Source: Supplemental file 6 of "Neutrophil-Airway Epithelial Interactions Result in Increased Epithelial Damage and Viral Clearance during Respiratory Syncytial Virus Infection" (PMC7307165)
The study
The authors grow primary human nasal airway epithelial cells from healthy adult donors at air-liquid interface until ciliated, infect them apically with GFP-tagged respiratory syncytial virus (RSV) A2 or mock infect them for 24 or 72 h, then add purified human blood neutrophils (5 × 10^5 per insert) to the apical side for 1 or 4 h. They examine the epithelium, the virus and the neutrophils.

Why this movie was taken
It is one of eight representative slow-motion videos (files 1 to 8) of ciliary beating across the infection and neutrophil conditions. The caption and frames do not say which condition file 6 shows, so infection status, infection time and presence of neutrophils are unsure. It is a single grey-scale transmitted-light view with no fluorescent marker. The methods describe an inverted microscope, 20× objective, 37°C, with recording at 198 frames per second; playback is slowed. The file has 23 frames; no clock or scale bar is visible.

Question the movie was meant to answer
Where in the field are cilia moving, and how do they beat in this culture?

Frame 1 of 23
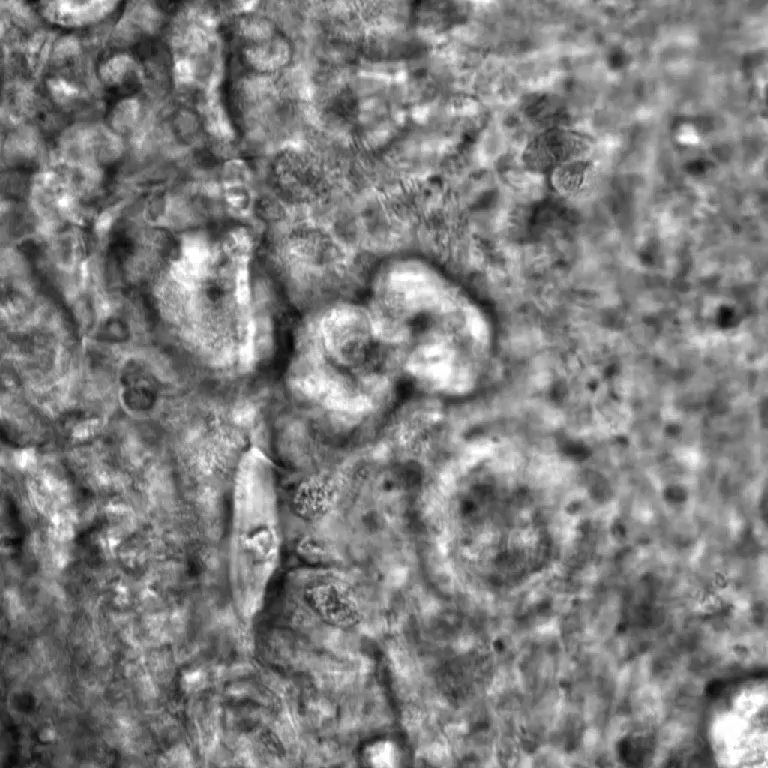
The system is a human nasal epithelium rebuilt at an air-liquid interface, where multiciliated cells normally share the surface with mucus-secreting cells above basal progenitors. Each multiciliated cell carries a few hundred cilia. Axonemal dyneins slide the microtubule doublets against one another, and the cilium turns that sliding into a fast power stroke and a slower recovery stroke, typically around ten beats per second in healthy airway, which moves mucus along. RSV is known to infect mainly ciliated cells, and the experiment asks whether infection and added neutrophils change this beating. This file's condition is not given.

The epithelial surface is uneven here: two large, rounded, highly refractile bodies sit together near the centre, with a similar body beside them and a spindle-shaped one below. They could be swollen or shedding epithelial cells, or mucus. The small granular profiles between them might be neutrophils, cell debris or epithelial cell tops; without a marker I can't assign them, and rounding alone does not prove infection. Fine parallel streaks just above the central pair, and around the small rounded bodies farther out, are probably ciliary tufts. Contrast comes from refraction alone, so a single frame cannot show which cilia are beating; that needs frame-to-frame change.

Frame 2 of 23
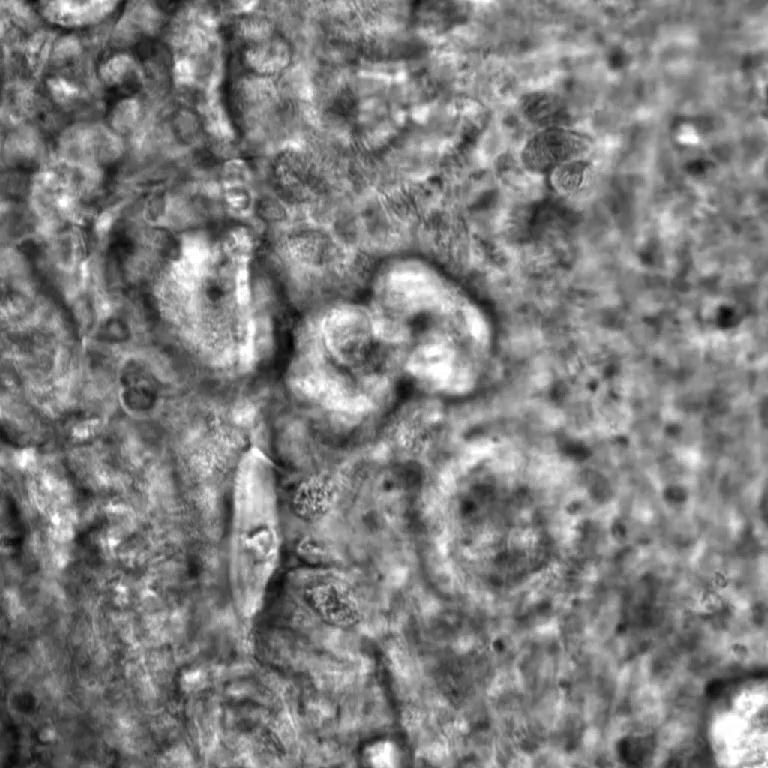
Ciliated cells are probably beating on the surface just above the central pair. The fine parallel streaks there have changed their slant and spacing since the last frame, while the two large refractile bodies and the spindle-shaped one have kept their outlines and positions. The whole epithelium therefore did not shift, and the change is local, as expected when dyneins bend cilia on anchored cells. The streaks look like bundles of neighbouring cilia lying side by side.

A round cell beside the long dark fold, beyond the streaks, has moved bodily by about 2% of its width, more than any other cell I can follow. Cilia beneath or around it are probably pushing it.

The small cluster farther out, beyond the upper right of the pair, changes too. Its oval profile is now more sharply striped, and both it and the round body against it have shifted slightly in the same direction. That fits cells being rocked by neighbouring cilia, though cilia sweeping over them could add to the change.

Two frames show motion but not a stroke direction or frequency. Nor do they show that the quieter areas lack beating cilia, since cilia out of focus would be missed.

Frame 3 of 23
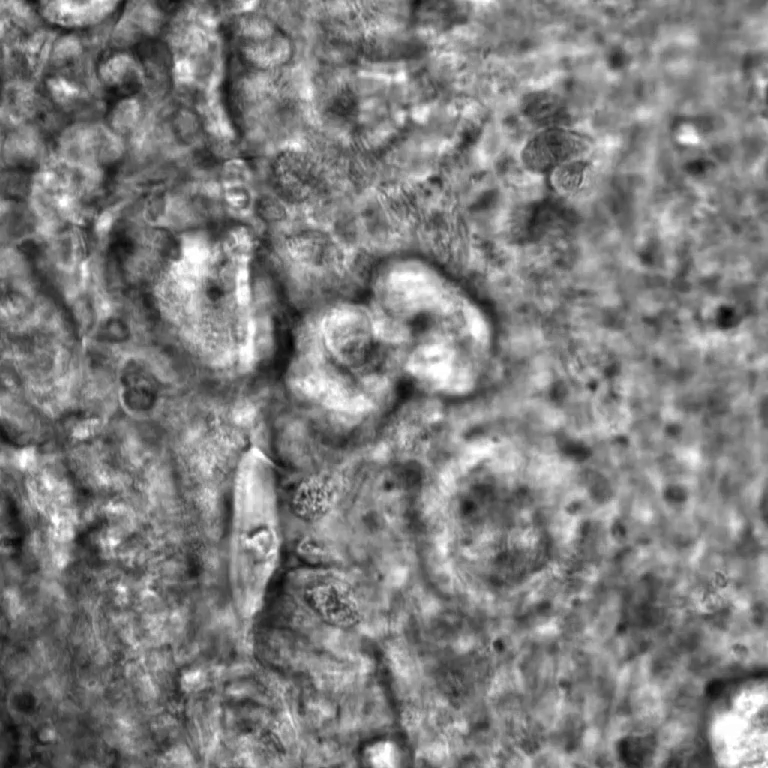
The ciliated surface above the central pair is probably still moving through its beat. Its parallel streaks remain in the same band, and those on its lower right, nearest the large refractile body, now stand out more clearly as fine lines. Across the moving areas the pattern is now close to the reverse of frame 1, which suits anchored cilia that have swung to the other side of their stroke.

The round cell beside the long dark fold has been thrown back the other way, by nearly 5% of its width, so the push on it reverses. A drifting cell would have kept going.

In the cluster beyond the upper right, the oval body and its round neighbour have hardly moved since the last frame, while the dark patch below them has changed. Cilia at the patch are therefore probably moving in their own right.

The large bodies hold still. At 198 frames per second consecutive frames would be about 5 ms apart, and a nasal beat, 8–25 per second at 37°C (PMC7312665), would fill 8 to 25 of them. A reversal within two frames is quick for that spacing, so recorded frames may have been skipped. Stroke direction remains unresolved.

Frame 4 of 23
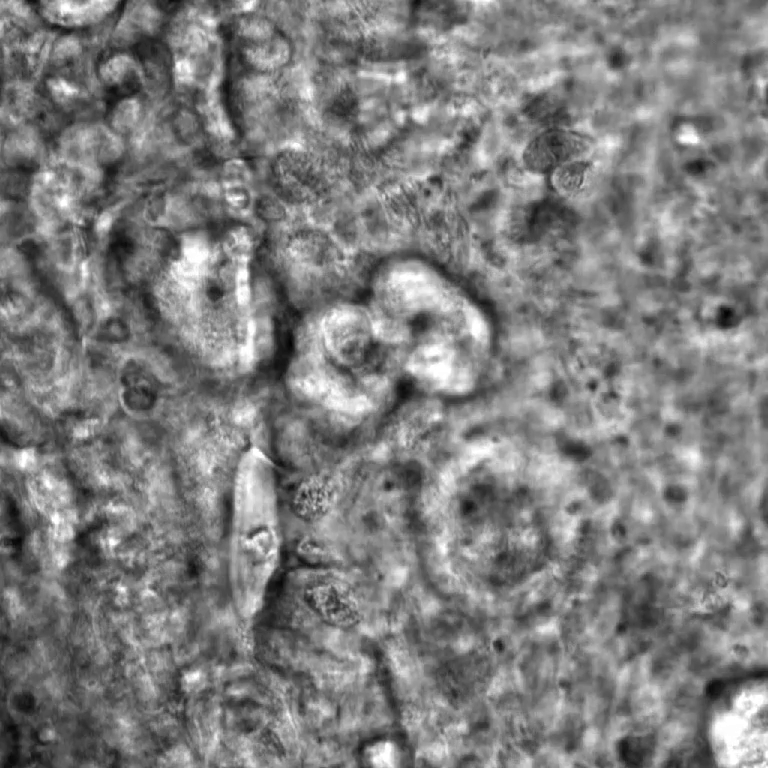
Cilia in the cluster beyond the upper right of the central pair are probably still sweeping. The dark patch just below the oval body now shows a fringe of fine, roughly parallel lines along the edge nearer the central pair, where the previous frame showed a more blurred border. This looks like a ciliary tuft seen partly from the side, its shafts bending into focus.

The oval body and the round body against it have shifted together by about 1% of the oval's width, so these cells are being rocked, probably by the cilia around them. The shift is too small to account for the new fringe, which therefore reflects bending of the tuft itself.

Above the central pair, the ciliary streaks have again changed in sharpness and spacing within the same band, consistent with anchored cilia passing through another part of their beat. The pattern across the moving areas is nearly the reverse of frame 2, so two frames again separate opposite parts of the beat. The large refractile bodies and the spindle-shaped one keep their outlines. Beat direction cannot yet be judged.

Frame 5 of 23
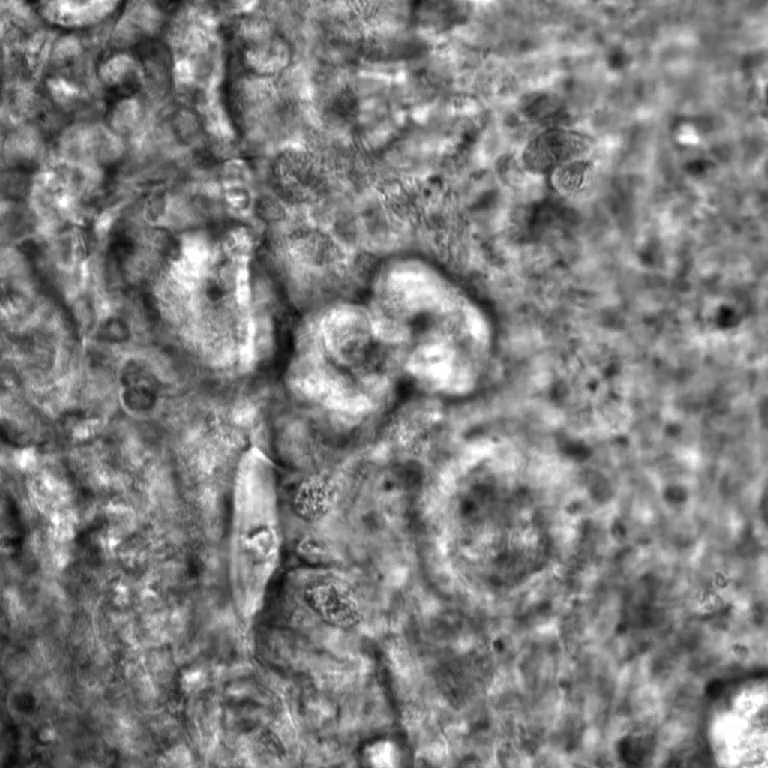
The cilia have probably completed their first beat in view. The pattern across the moving areas now resembles frame 1, after being its opposite in frame 3, so a return takes about four frames. The round cell beside the long dark fold has swung back to where it was in frame 2, a three-frame return, so the cilia driving it probably beat faster.

Above the central pair the cilia do not move as one sheet. The evenly slanted streaks of the previous frame have become more broken at the end farther from the large refractile body, while those closer to it remain visible as finer, steeper lines. Neighbouring tufts may therefore be at different phases of the stroke, as in the travelling waves known from other ciliated epithelia, although cilia leaving the focal plane at one end would look the same.

Below the oval body, the fringe on the dark patch has softened and the patch has changed shape, while the oval and the small round body against it barely move. A brief fringe suits a tuft sweeping through focus better than a fixed edge on the cell. One return is too few to fix a rate, and stroke direction stays open.

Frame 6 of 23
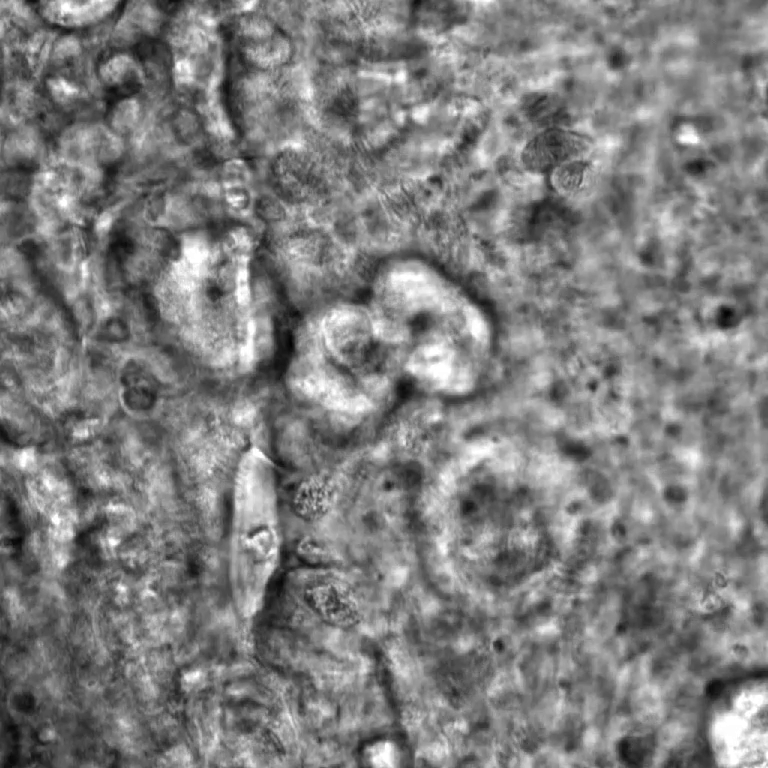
Cilia are probably returning to an earlier beat position at several sites. The small profile between the oval body's cluster and the streaks above the central pair, with its dark, striped core, again looks much as it did in frame 2, four frames ago, and the streaks above the pair partly recover their frame 2 pattern. On the far side of the oval from the dark patch, a small tuft shows coarser, more distinct slanted stripes, resembling frames 1 and 5.

The oval and the round body against it have swung back together by about 1% of the oval's width, reversing the shift of frame 4. They are thus rocked to and fro rather than carried along, and the tufts around them change far more than this small movement explains.

Above the central pair, the streaks that had broken up look more evenly slanted and parallel again, so the earlier break-up was a phase of the beat and not lasting disorder. A tuft can pass through a similar slant in both its power and recovery strokes, but the intermediate frame 4 looked opposite, which favours a full beat of about four frames. The outlines of the large refractile bodies remain still.

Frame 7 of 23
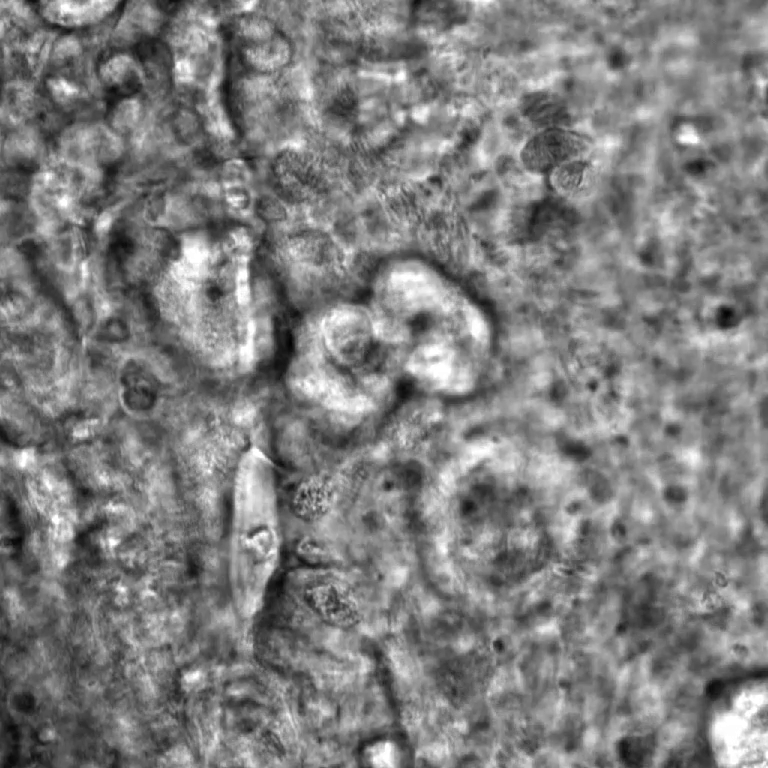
Cilia are probably beating at a further site, at the outer edge of the large ring-shaped profile below and to the right of the central pair. A short bundle of fine, nearly parallel streaks stands out there, sharper than the faint short lines of the previous frame and resembling the pattern of frames 2 and 3. The ring itself keeps its shape, so a tuft bending into focus explains this better than movement of the whole structure.

Above the central pair, the even slant has given way to coarser, broken flecks, while steeper lines remain clear beside the large refractile body. The dark patch below the oval body has a firmer edge again.

Across the moving areas this frame resembles frame 3 and opposes frame 5, so cilia at many sites have again taken about four frames to return. The round cell beside the long dark fold keeps its faster, three-frame swing, which argues against a flicker of focus or lighting shared by the whole field. Movement is therefore rhythmic and local, but stroke direction cannot be read.

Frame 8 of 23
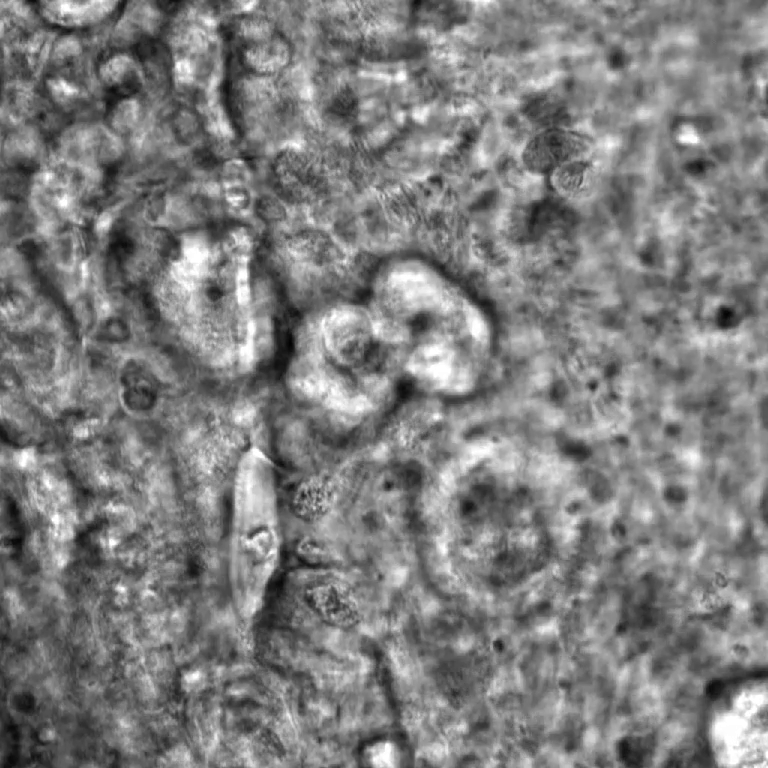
The short bundle at the outer edge of the large ring-shaped profile was probably a ciliary tuft passing briefly through focus. Its streaks have gone after one frame while the ring beneath has not moved. A mucus strand or loose debris would more likely linger or appear displaced nearby, so this strengthens the ciliary reading.

Above the central pair, the cilia farther from the large refractile body have regrouped from broken flecks into longer, more parallel slanted lines. To the right of the pair, fine hair-like streaks beside a few dark granules are clear, possibly another small tuft, and they resemble their pattern in frame 4. The dark patch below the oval also has nearly its frame 4 fringe. These repeats at separate sites suggest that many cilia have completed another beat in about four frames.

The oval body and its round neighbour have shifted together, by about 1% of the oval's width, so they are probably rocked as a pair by nearby cilia. The large bodies keep their outlines, and stroke direction remains unresolved.

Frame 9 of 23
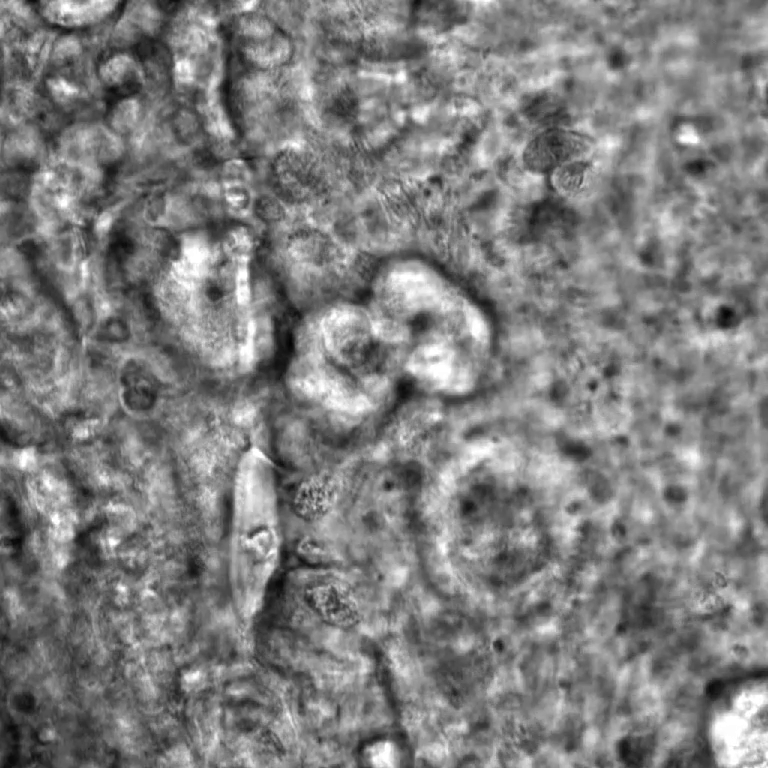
Cilia in the dark patch below the oval body have probably swung into the position they held in frame 5. The firm edge on the side nearer the central pair has loosened, and the patch closely matches its frame 5 shape while differing from frame 7, its opposite phase. This is a four-frame return at an anchored tuft. If the frames were consecutive at 198 per second, four would be about 20 ms, or 50 beats per second, well above the 8–25 per second reported for human nasal cilia at 37°C (PMC7312665). Recorded frames have therefore probably been skipped.

On the oval's far side, the small tuft's slanted stripes stand out more clearly. Above the central pair, the long parallel lines have become shorter and less even. The hair-like streaks beside the dark granules to the right of the pair have faded, so that tuft has moved on to another part of its beat. The oval and its round neighbour make only a small shared shift in this step. Stroke direction remains unresolved.

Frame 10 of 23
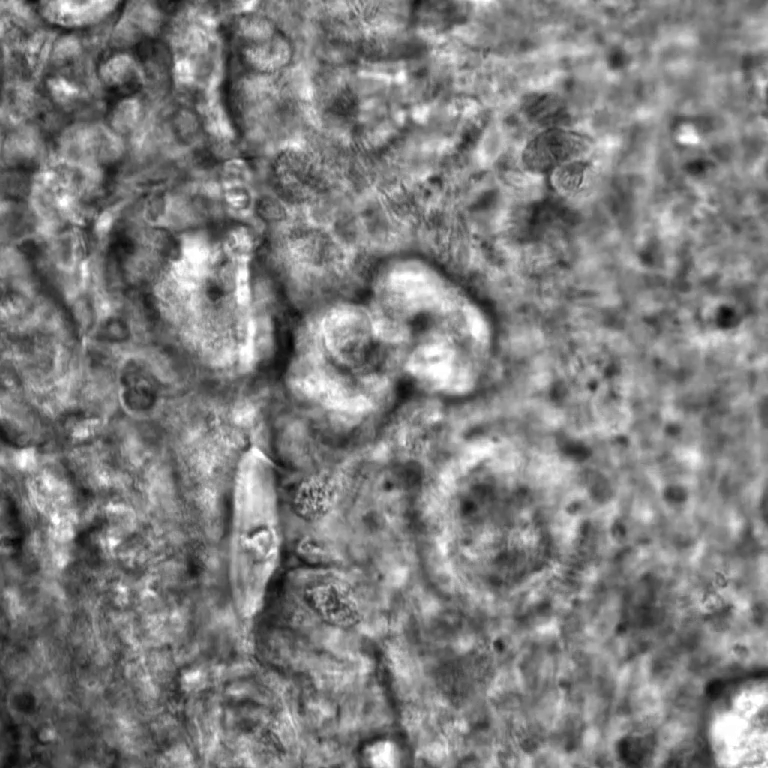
Cilia at the outer edge of the large ring-shaped profile have probably swung back into view. A short bundle of fine parallel streaks is visible there again while the ring stays fixed. The streaks lie a little differently from those of frame 7 and more like the fainter lines of frame 6, so this is probably a position just before the one seen in frame 7, reached again after four frames. Return to the same place favours an anchored tuft over drifting mucus or debris.

On the far side of the oval body, the tuft's slanted stripes are darker and broader, much as in frame 6, perhaps because neighbouring shafts have bunched together. The striped core of the small profile nearer the streaks also matches frame 6. Above the central pair, the cilia farther from the large refractile body have lost some of their clear, separate lines, while the steeper lines nearer it persist. The dark patch below the oval keeps a fringe. Many tufts therefore share a similar beat duration, although no shared stroke direction can be read.

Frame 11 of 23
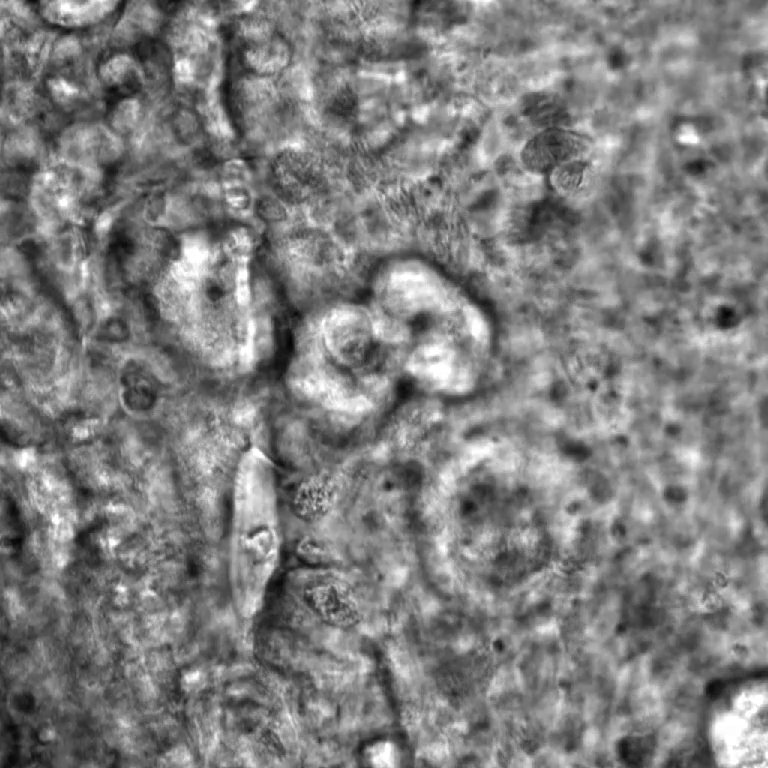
Cilia to the right of the central pair have probably swung back into focus. Fine hair-like streaks stand out again beside the dark granules, much as in frame 7, while the main granules have kept their places. At the ring-shaped profile's outer edge, the bundle also returns to its frame 7 position, with sharp short lines. Return to fixed spots after four frames at both sites favours anchored, rhythmically beating tufts over drifting mucus.

The dark patch below the oval body shows a clear fringe of fine parallel lines on the side nearer the central pair, while the tuft on the oval's far side has lost its broad dark stripes. These neighbouring tufts are therefore not in step here, although focus depth could contribute. A small profile beside the oval has drawn into a dark round shape, as it did in frame 7, so it is probably another beating tuft rather than a new particle.

Above the central pair, the slanted lines are more distinct again. The oval and its round neighbour have swung together once more. The rhythm is now clear in frames, but its real duration and the stroke direction are not.

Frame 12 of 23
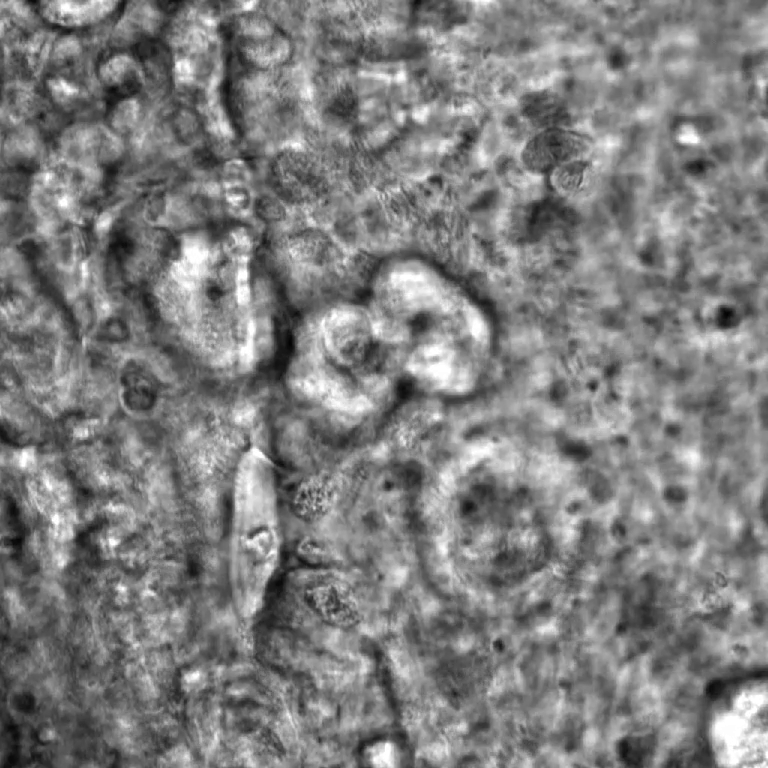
Cilia in the dark patch below the oval body have probably moved on from the position that showed their shafts best. The fringe on the side nearer the central pair has lost most of its separate lines, and the patch has drawn into a darker, arched shape. The fringe has now sharpened and softened repeatedly at one place, which fits an anchored tuft bending through focus.

The small dark round profile beside the oval is still rounded but blurrier, and it resembles its frame 8 appearance. It has held its place while changing shape with the beat, as a tuft seen nearly end-on would; a fixed particle would not round up and open out again every four frames.

Beside the dark granules to the right of the pair, the hair-like streaks persist but are fainter and spaced as in frame 8. Nearer the large refractile body, the steep lines look longer and more separate. The oval and its round neighbour make another small shared swing. Many sites thus repeat after about four frames without all reaching the same position together, and stroke direction cannot be read.

